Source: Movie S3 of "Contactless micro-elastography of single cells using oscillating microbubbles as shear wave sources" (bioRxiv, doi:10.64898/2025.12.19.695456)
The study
The authors place a gas microbubble near a single cultured megakaryocyte (MEG-01 line) in culture medium, drive the bubble with a continuous ultrasound signal, and film the cell by bright-field microscopy (×60) with a high-speed camera at 120,000 frames per second. Phase tracking converts the images into displacement maps.

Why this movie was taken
It is one of three movies of displacement in the cell, each filtered to a different frequency band; this one keeps 45.5–47 kHz. The drive is 30.8 kHz, with the bubble oscillating nonspherically. It is a computed map, not a raw image or a fluorescent marker: colour is the X-component of displacement, red positive, blue negative, white near zero, on a scale of −1 to 1 (no unit printed). The area outside the cell is blank and the bubble is not shown. Axes X and Z are in µm; the printed clock runs from 0 to 824 µs over 100 frames, about 8.3 µs apart, so one oscillation cycle spans under three frames.

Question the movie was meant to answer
In this frequency band, how does the displacement pattern inside the cell change over time, and does it travel or stay in place?

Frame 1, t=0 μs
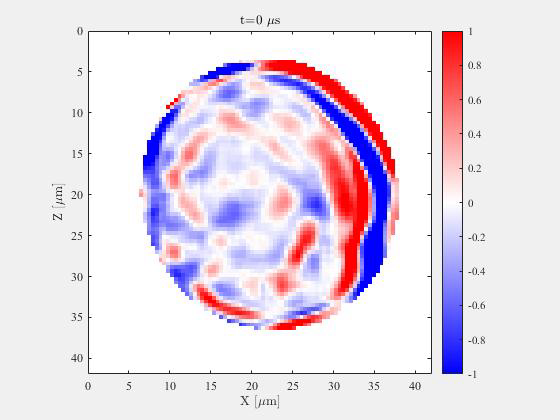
The system is a single MEG-01 megakaryocyte, a platelet-precursor line, here roughly 31 µm across. Such cells have a plasma membrane backed by an actin-rich cortex, a viscoelastic cytoplasm and a large, usually stiffer nucleus, none of which this displacement map identifies directly. The nearby bubble pulsates and changes shape, shaking the cell. At these frequencies, sound in water has a wavelength of centimetres, so micrometre-scale bands cannot be compression waves. They could come from slower shear-type or surface motion, which at tens of kilohertz depends on viscosity as well as stiffness, or from uneven tracking of the cell's optical contrast. The 45.5–47 kHz band contains 1.5 times the drive (46.2 kHz), a component that a bubble's nonspherical, half-frequency shape oscillation could plausibly supply.

The cell is already in motion at clock zero, as expected under continuous drive. Its high-X flank moves most: neighbouring crescents, each about 2–5 µm thick, follow the cell margin and move in opposite X directions at the limits of the scale. The interior moves more weakly, in small patches of opposite sign, and the other margins show thinner strong segments. The bubble probably lies nearest the high-X flank, with motion damped inward, but high-contrast edges can also exaggerate tracked displacement. One frame cannot tell whether the crescents travel inward or reverse sign in place.

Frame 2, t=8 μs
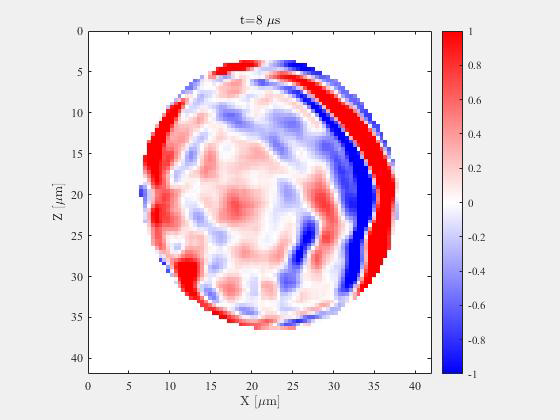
The cell has swung through more than a third of a cycle (about 0.38 at 46 kHz), and much of it now moves in the opposite X direction. The margin opposite the strongest flank, a central region near X = 18 µm and a narrow strip near X = 26 µm all reversed close to where they were. This favours a largely in-place oscillation, probably because waves reflect at the cell boundary or because the whole small cell is driven at once.

The reversal is not uniform, so the cell does not move with a single phase. On the high-X flank, the main positive crescent now overlaps the upper part of the former negative one, but lies slightly outward of it. It could equally be the old outer positive crescent shifted inward by 1–2 µm. Part of the high-Z margin stayed positive. A travelling component or local phase lag may therefore be mixed in; with under three frames per cycle, one step cannot separate them.

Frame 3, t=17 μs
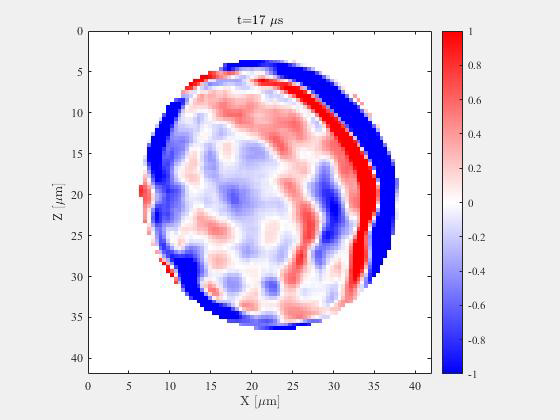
The cell has swung back through another 0.38 cycle or so, again with most regions reversing close to where they were. The patch near X = 18 µm, the strip near X = 26 µm and the low-X flank have now alternated in sign through all three frames. Just outside the strip, the region near X = 29 µm and a broad low-Z band also reversed. Such irregular patches keeping their positions fits a mainly standing oscillation, probably shaped by boundary reflections and uneven internal stiffness, though no organelle can be assigned.

On the high-X flank, the two crescents exchanged sign while the line between them stayed near X = 35 µm at mid-height, strengthening the in-place reading. A steady inward wave could look similar, because one frame step carries it nearly one band width. Along the low-Z side of this flank, the thin negative rim did not reverse but joined a broad negative band, so local phase lag or some inward travel remains possible there.

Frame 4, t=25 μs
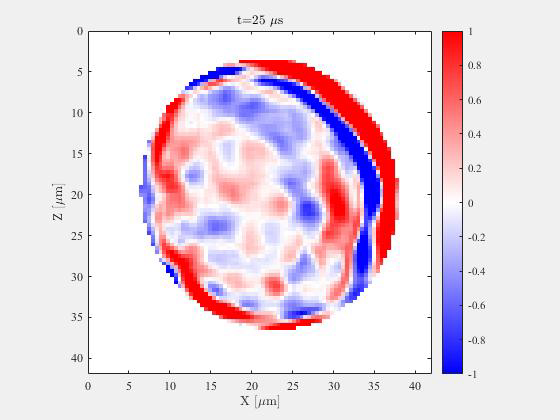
The cell has swung through another 0.38 cycle or so, and almost every region reversed: both high-X crescents, most of the low-X flank, the broad low-Z band and small patches such as the one near X = 23, Z = 31 µm. Much of the low-Z rim that failed to reverse last time has now done so, so its lag was probably local.

The match is not exact. At mid-height the line between the crescents lies about 0.2–0.5 µm farther outward, and inside it the X = 30 µm patch broadened while the X = 26 µm strip broke up. One fixed pattern should change strength everywhere together, so neighbouring parts of the cell probably differ in phase. The outward shift needs care: an inward wave sampled this sparsely would also appear to creep outward. Near-complete reversal therefore cannot yet separate an in-place oscillation from a wave on the high-X flank. At this sampling, a single-phase pattern should soon miss a reversal everywhere at once; staggered misses would favour travel.

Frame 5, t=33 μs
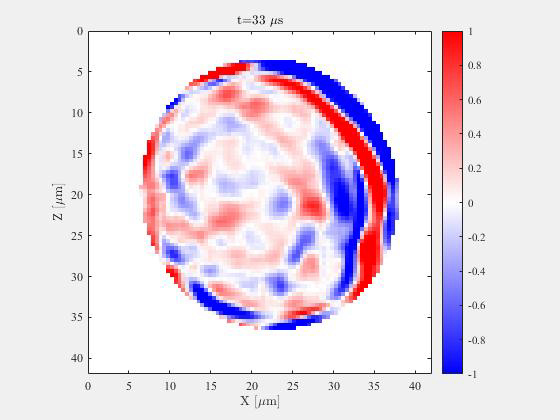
The cell has swung through another 0.38 cycle or so and most of it reversed again: both high-X crescents, the X = 30 µm patch, the high-Z margin, and small interior patches near X = 23.5, Z = 21 µm and X = 23, Z = 31 µm. The low-X flank did not follow: a positive zone that lay just inside its thin negative rim now occupies the rim, with negative motion behind it. The miss is therefore local rather than simultaneous, as expected if parts of the cell differ in phase, and it suggests outward passage at that margin.

Motion weakened unevenly: the low-Z band and much of the centre are fainter, while the X = 30–31 µm patch stays strong.

At mid-height the line between the crescents lies about 0.6–0.9 µm farther outward, more than in the previous step. An inward wave with the roughly 6–8 µm wavelength suggested by band spacing would appear, at this sampling, to creep outward about 0.7–0.9 µm per frame. Repetition of that shift strengthens the case for inward travel in the high-X periphery, probably launched at the bubble-facing margin, while several interior patches largely keep their places.

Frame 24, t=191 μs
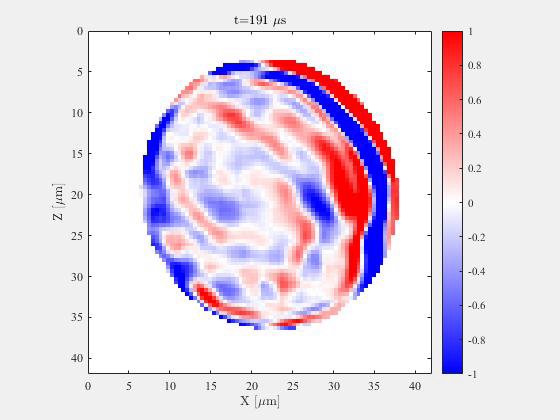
The cell keeps vibrating in a similar pattern after about seven more cycles: at 183 µs its bands nearly repeat those at 33 µs, and the interior moves slightly more strongly. The narrow frequency filter favours such repetition, and the blanked surroundings hide any change outside the cell, so this neither shows nor excludes softening or damage.

A staggered reversal miss appears on the high-X flank. Between 158 and 166 µs the outermost rim stayed negative while the centre and low-X flank reversed, and the positive band inside it moved inward by about 3 µm. Over the next frames the bands alternated sign and crept outward, as a sparsely sampled inward wave should. The inner patches at X = 27–32 µm crept too, so inward phase travel reaches several micrometres below the margin; the deeper interior remains ambiguous.

A wavelength of roughly 6–8 µm at 46 kHz gives about 0.3 m/s. Shear in a fluid merely as viscous as water would run at about 0.7 m/s at this frequency, so the slow speed does not report soft cytoplasm directly; cortex or surface motion, or tracking at high-contrast edges, could contribute.

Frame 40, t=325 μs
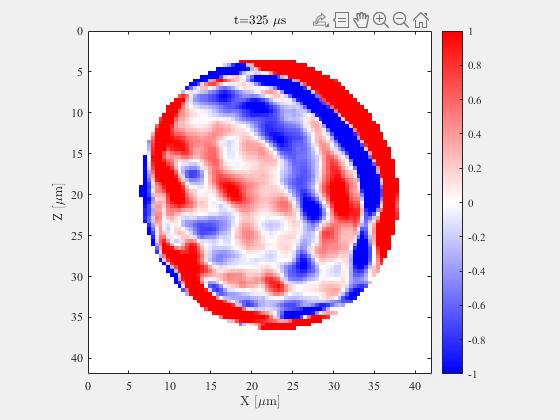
The cell remains in driven vibration about six cycles later, but it is gaining strength: centre motion is now roughly half as large again as in the first 100 µs. Its pattern at 300 µs closely repeats that at 191 µs, even in small interior patches. That 108 µs spacing is about five cycles near 46 kHz, so the spatial pattern is keeping its form while its amplitude grows. The bubble's shape oscillation may be building up; the map does not show the bubble.

The staggered miss recurs between 308 and 316 µs: the high-X rim stays negative and its negative zone thickens while the positive band inside shifts inward about 2.5 µm, again favouring inward travel there. A thin low-X strip stays positive while the zone behind it turns negative, so positive motion is being passed outward to that margin.

The deeper interior looks more standing-like. Its centre is weak at 191 and 300 µs, which fall at the same point of the cycle, then stronger and alternating through 325 µs, with patches such as X = 15, Z = 24 µm reversing in place. Overlapping motion from the margins or uneven internal stiffness could shape these patches.

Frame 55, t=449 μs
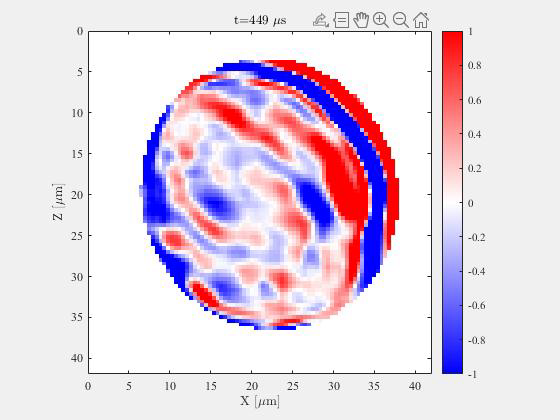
The cell vibrates in the same spatial pattern more than five cycles later, and more strongly: centre motion is now about 1.8 times its level in the first 100 µs. Its 433 µs pattern nearly repeats that at 325 µs, even in small patches.

Since 108 µs holds about five cycles, frames can be reordered by phase: 416, 441, 424, 449, 433 µs. The high-X bands then move steadily inward: at mid-height a positive band passes from about X = 36 to 31 µm while the negative rim thickens, and by 449 µs a thin positive rim follows. This supports phase travel there more directly than the reversals did.

In the same order, low-X flank motion passes outward, its negative zone moving from about X = 10 µm to the rim. Both flanks therefore show phase advancing toward low X. One wave crossing the whole cell is a possible reading, but the centre does not supply the link: most of it between about X = 13 and 22 µm changes sign nearly together, and only a weak patch near X = 18, Z = 20 µm shifts about 2 µm toward low X. Reflections or uneven stiffness may break up the interior pattern.

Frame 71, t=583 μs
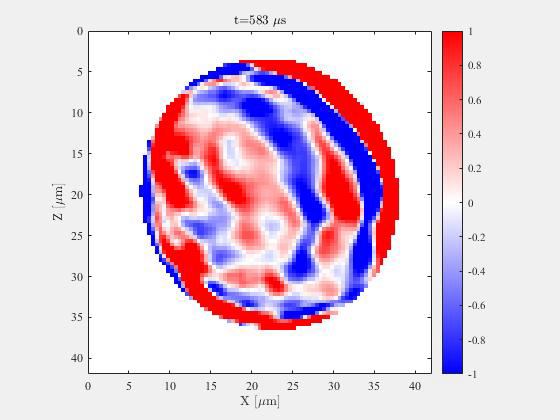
The cell holds the same spatial pattern about six cycles later, with centre motion now about twice its level in the first 100 µs and much of the flank at the display limit. The 558 µs pattern nearly repeats 449 µs, and at 583 µs the motion is almost the negative of 549 µs, about half a cycle away, even in small patches. The narrow filter favours such repetition and blurs changes over hundreds of microseconds, so it neither proves exact locking to 1.5 times the drive nor excludes brief softening.

The spatial phase order is more informative. Ordered by phase (549, 574, 558, 583, 566 µs), one positive band at mid-height moves inward from about X = 35 to 28 µm, while low-X motion again passes outward. Phase therefore runs from the high-X flank inward. Its wavelength is about 6 µm at the margin and nearer 10 µm deeper in, giving roughly 0.3–0.5 m/s. The central patches shift less regularly and mostly keep one phase, probably because reflections or uneven stiffness give a largely in-place motion there.

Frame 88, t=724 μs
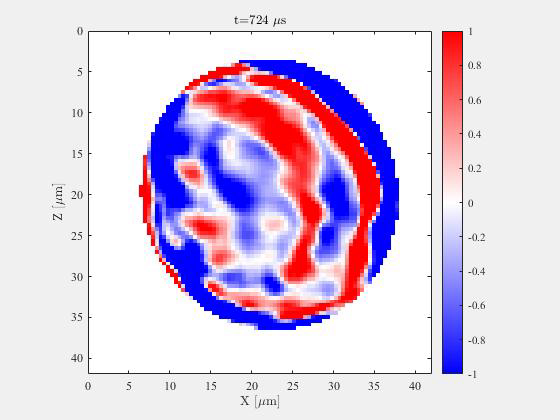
The cell keeps the same driven pattern more than six cycles later, and its growth has levelled off. Its 691 µs pattern repeats 583 µs, and by 724 µs almost every region has the opposite sign. About 6.5 cycles separate 583 and 724 µs, so this is expected half-cycle inversion, not a mechanical response or damage.

Ordered by phase (691, 716, 699, 724, 707 µs), the high-X positive rim detaches as a band and moves inward at mid-height from about X = 37 to 32 µm. This implies a wavelength near 6 µm in the periphery and roughly 0.3 m/s. That cannot simply be converted to a cytoplasmic stiffness: at 46 kHz, water's viscosity alone would give shear a wavelength near 15 µm, a speed near 0.7 m/s and almost complete loss within one wavelength, and cytoplasm should be at least as viscous. The short, persistent bands more likely reflect cortex or surface motion, overlapping patterns of different phase, or edge tracking.

Low-X motion again passes outward. In the centre, the X = 18 µm patch shifts toward low X, but its surroundings weaken and recover nearly together, at their faintest at 699 and 707 µs, so motion there is largely in place.

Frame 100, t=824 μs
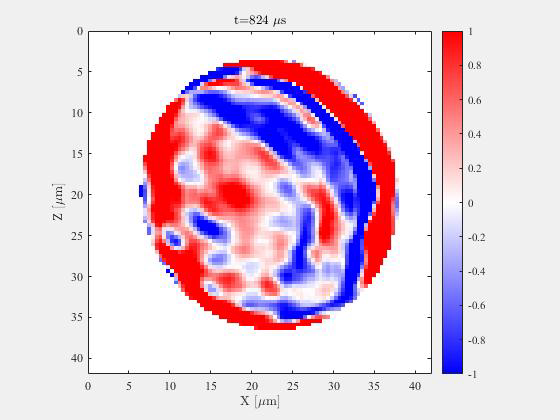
The cell is still carrying the driven pattern at the end of the record, after about 38 cycles. The 791 µs pattern closely resembles 724 µs, and 824 µs is close to the inverse of 791 µs, as the timing predicts.

Ordered by phase (791, 816, 799, 824, 807 µs), one positive band at mid-height moves inward from about X = 33.5 to 27 µm, reaching nearly the next positive band's place at 791 µs. Travel per cycle and band spacing agree at about 8 µm, or nearly 0.4 m/s. Because 46 kHz is below the camera's 60 kHz limit, a genuine 46 kHz component would keep this direction despite the sparse sampling. The phase delay is therefore real in the map, but it is shorter in wavelength and less damped than bulk shear in watery cytoplasm should be, so the wave type stays open.

Low-X motion again passes outward. The X = 18 µm patch shifts 2–3 µm toward low X, while central motion weakens at 807 and 816 µs and otherwise changes nearly in step. The pattern therefore shows inward phase travel on the high-X flank, probably the bubble-facing side, outward travel at the low-X rim, and a mainly in-place centre. Reflection, uneven stiffness and cortex-guided motion remain unseparated.

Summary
A single MEG-01 megakaryocyte is being shaken by a nearby bubble, which is not shown. It was already moving at 0 µs, strongest at its high-X flank, probably the bubble-facing side. Over about 38 cycles the spatial pattern kept its form, but motion grew: in the centre it roughly doubled, levelling off after about 600 µs, while the flank reached the display limit. Within each cycle, phase runs inward from the high-X flank and outward at the low-X rim, whereas most of the centre changes nearly together. The apparent wavelength is about 6 µm at the high-X margin and about 10 µm deeper in, or roughly 0.3–0.5 m/s. At 46 kHz, water's viscosity alone would give shear about 0.7 m/s, with almost complete loss within one wavelength. The bands therefore do not yield a cytoplasmic stiffness. The blanked surroundings and narrow filter also mean that an unchanged outline and repeating patterns cannot rule out softening or damage.

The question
The answer is mixed: the pattern shows directed phase on the flanks and mostly stays in place in the centre. Seen frame by frame, about 70–90% of the moving area simply reverses sign, because each frame advances about 0.38 cycle. Phase ordering shows a positive band moving from about X = 35 to 28 µm (549–583 µs) and from 33.5 to 27 µm (791–824 µs). On the high-X flank about 95% of points lag toward low X. Between about X = 13 and 22 µm the phase is nearly flat, so no continuous wave is seen crossing the cell. The authors describe no clear propagation at 45 kHz and read this as shear waves being overdamped at high frequency. That fits the centre and the lack of a cell-crossing wave; the flank phase delay need not be a propagating shear wave. By the same measure, the companion movie at the drive frequency is almost purely standing, and the one at 15 kHz has phase running toward low X across the centre as well. The map shows only X-displacement in one plane and omits the bubble, so source and wave type remain inferred.

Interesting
1. Interior motion doubled while the pattern stayed similar. The 15 kHz companion also roughly doubled, but the drive-frequency one stayed nearly constant despite a narrower filter. This points to the bubble's half-frequency shape oscillation building up, more than to filter start-up or cell softening. I am confident of the growth, less so of its cause. Test: measure bubble shape amplitude simultaneously.

2. Small patches recur, such as the one near X = 15, Z = 24 µm, moving almost opposite to its surroundings. Patches close to the same place do this in both companion bands, so they probably mark a fixed feature such as the nucleus, membranes or granules, or uneven tracking contrast, rather than a passing wave. Identity is a guess. Test: register maps with nuclear, membrane and actin labels, then rotate the drive direction.

3. Strong crescents follow both flanks and carry most of the phase delay. The actin cortex could guide this motion, or edge tracking could create it; bulk shear in the cytoplasm fits poorly. Confidence is low to moderate. Test: disrupt actin with latrunculin, track a passive bead of similar optical contrast, and compare phase speed across frequencies.

